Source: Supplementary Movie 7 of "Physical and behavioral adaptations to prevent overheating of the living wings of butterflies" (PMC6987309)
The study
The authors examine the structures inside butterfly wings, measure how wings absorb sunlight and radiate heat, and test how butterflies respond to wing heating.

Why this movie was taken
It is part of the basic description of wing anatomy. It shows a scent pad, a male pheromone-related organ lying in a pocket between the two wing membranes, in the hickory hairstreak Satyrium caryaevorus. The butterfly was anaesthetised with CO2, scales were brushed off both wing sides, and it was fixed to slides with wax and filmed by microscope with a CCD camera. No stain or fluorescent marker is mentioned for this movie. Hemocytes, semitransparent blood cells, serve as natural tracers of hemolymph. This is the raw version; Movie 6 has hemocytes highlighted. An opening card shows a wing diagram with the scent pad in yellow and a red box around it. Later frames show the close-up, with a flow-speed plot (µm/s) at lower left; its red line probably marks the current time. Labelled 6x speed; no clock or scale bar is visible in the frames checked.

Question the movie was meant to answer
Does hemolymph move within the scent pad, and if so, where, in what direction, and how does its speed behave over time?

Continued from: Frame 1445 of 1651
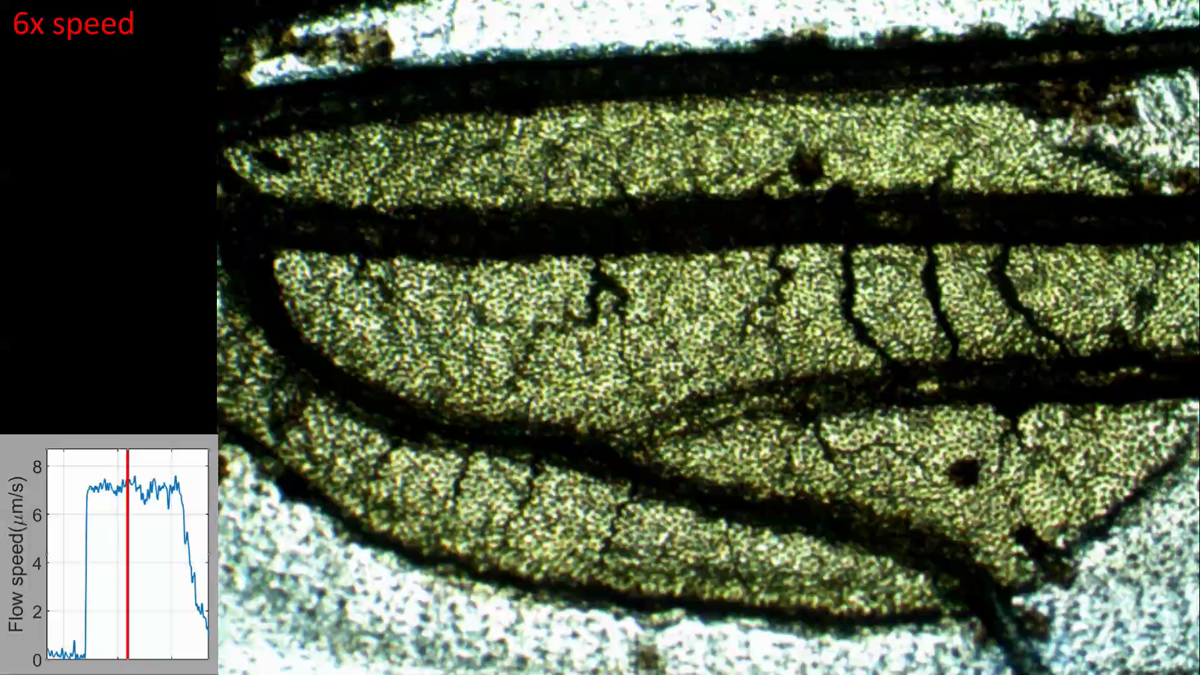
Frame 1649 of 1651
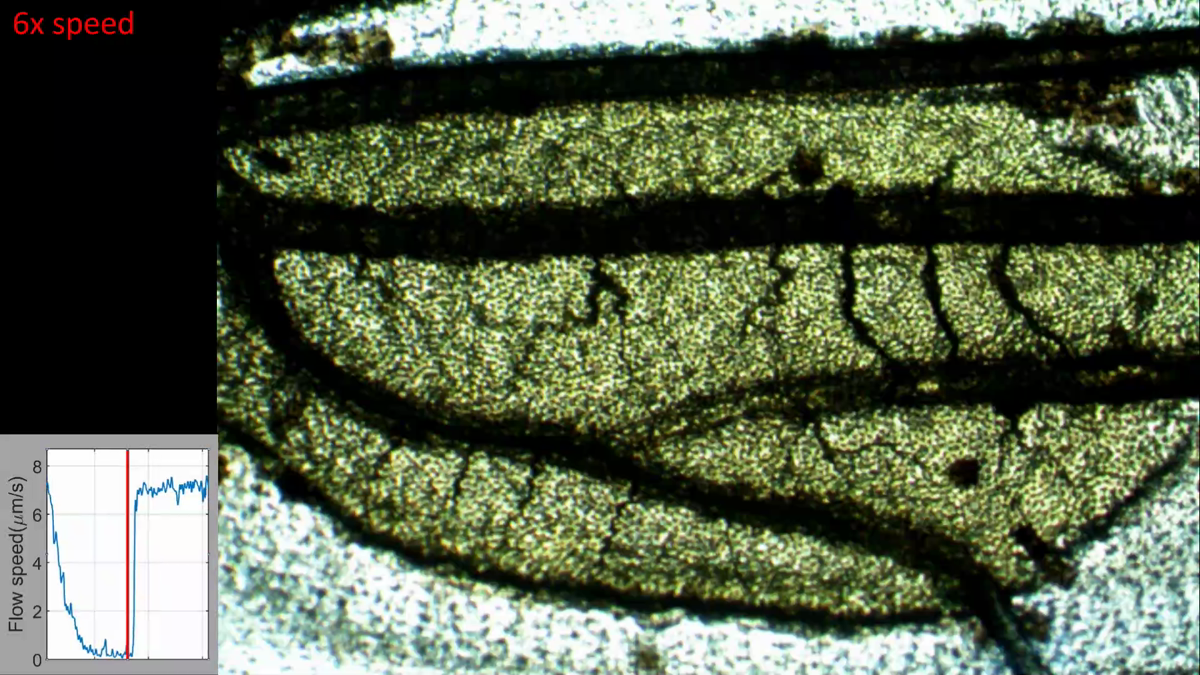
The scent pad's hemolymph passes through one more full decline and ends the movie almost still: speed holds near 7 µm/s, falls in steps, then lies close to zero. The trace shows an abrupt restart a second or two ahead, but the footage stops before reaching it. At 25 frames per second, the fall takes about 11 seconds and the pause nearly 20, so resting time again varies. Veins keep their width, and the front compartment dims again, while hemocytes come to rest throughout the pad.

The quiet phase also constrains heart reversal. Backward flow would show as moving hemocytes, and none drift toward the base through the tissue, so a reversed heartbeat, if present then, does not draw hemolymph back through the pad at any matching speed. It could simply leave the pad unperfused.

Overall, the pad is supplied intermittently, in stereotyped bouts that run one way, across the compartments to the outlet at the distal rear corner. That pattern fits the wing heart the authors report at this corner in hairstreaks, beating in bouts or being supplied in bouts, but its beat is not visible here. Flow inside the dark veins still rests on the authors' arrows.

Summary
The scent pad is a pocket of living tissue divided by veins, and hemolymph crosses it one way, in bouts. Hemocytes drift through the compartments outward and toward the rear, and beyond the vein fork they turn back toward the base, so their paths converge on the distal rear corner where one vein leaves the pad. This matches the authors' arrows (frame 265). The first clip (frames 273–709) is real time, about 17 s at 25 frames per second, and shows steady flow plotted near 7 µm/s. The following fades and card are edits. The 6x clip opens almost at standstill (frame 821). Flow then restarts in nearly all compartments within about a second, holds for roughly 33–35 s, and fades in steps over 8–11 s to a pause of about 16–25 s. Restarts come about 60–68 s apart, and the movie ends in another pause (frame 1649). Veins keep their width throughout, which favours a pump switching on and off over a vein being squeezed. The paper's supplement reports a wing heart draining hairstreak pads at this corner and a cycle of about once a minute; its beat is not resolved here.

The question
Largely answered. Hemolymph moves within the pad tissue, not only in the veins: hemocytes drift between the veins toward the distal rear corner (frames 273–709), while the membrane outside shows no comparable movement. Flow is intermittent, with fast starts and slower stops (frames 821, 1029, 1237, 1445 and 1649), and hemocytes rest in the pauses without drifting back. Two limits remain. The veins are too dark to confirm base-to-margin flow inside them, which rests on the authors' arrows. The plotted 7 µm/s also looks too low: hemocytes cross about a twentieth of the pad each second, around 100 µm/s if the pad is 2–3 mm long, so the trace may average in still tissue or be mis-scaled.

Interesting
1. Flow starts within about a second but takes 8–11 s to fade, in steps. A wing heart at the outlet may switch on at full strength and then weaken or drop beats, while compliant walls release stored pressure. Sure of the asymmetry, unsure of the cause. Test: film the outlet corner at higher magnification alongside pad flow and the dorsal heart.

2. Pauses vary in length, yet flow returns to nearly the same plateau and the same direction. In the painted lady, the authors show flow reversing in a wing vein, so the hairstreak pad may be perfused only while its outlet pump draws or the veins supply it. Low confidence, from only a few cycles. Test: longer recordings without CO2, tracking hemocytes in the veins and the pad together.

3. The front compartment passes about 1–3% more light during each bout and returns in each pause, while the membrane outside stays constant. It may fill and empty slightly with perfusion, or its hemocyte content may change. Sure that it recurs in all three bouts of the 6x clip, unsure of the cause. Test: measure pad thickness through several cycles.

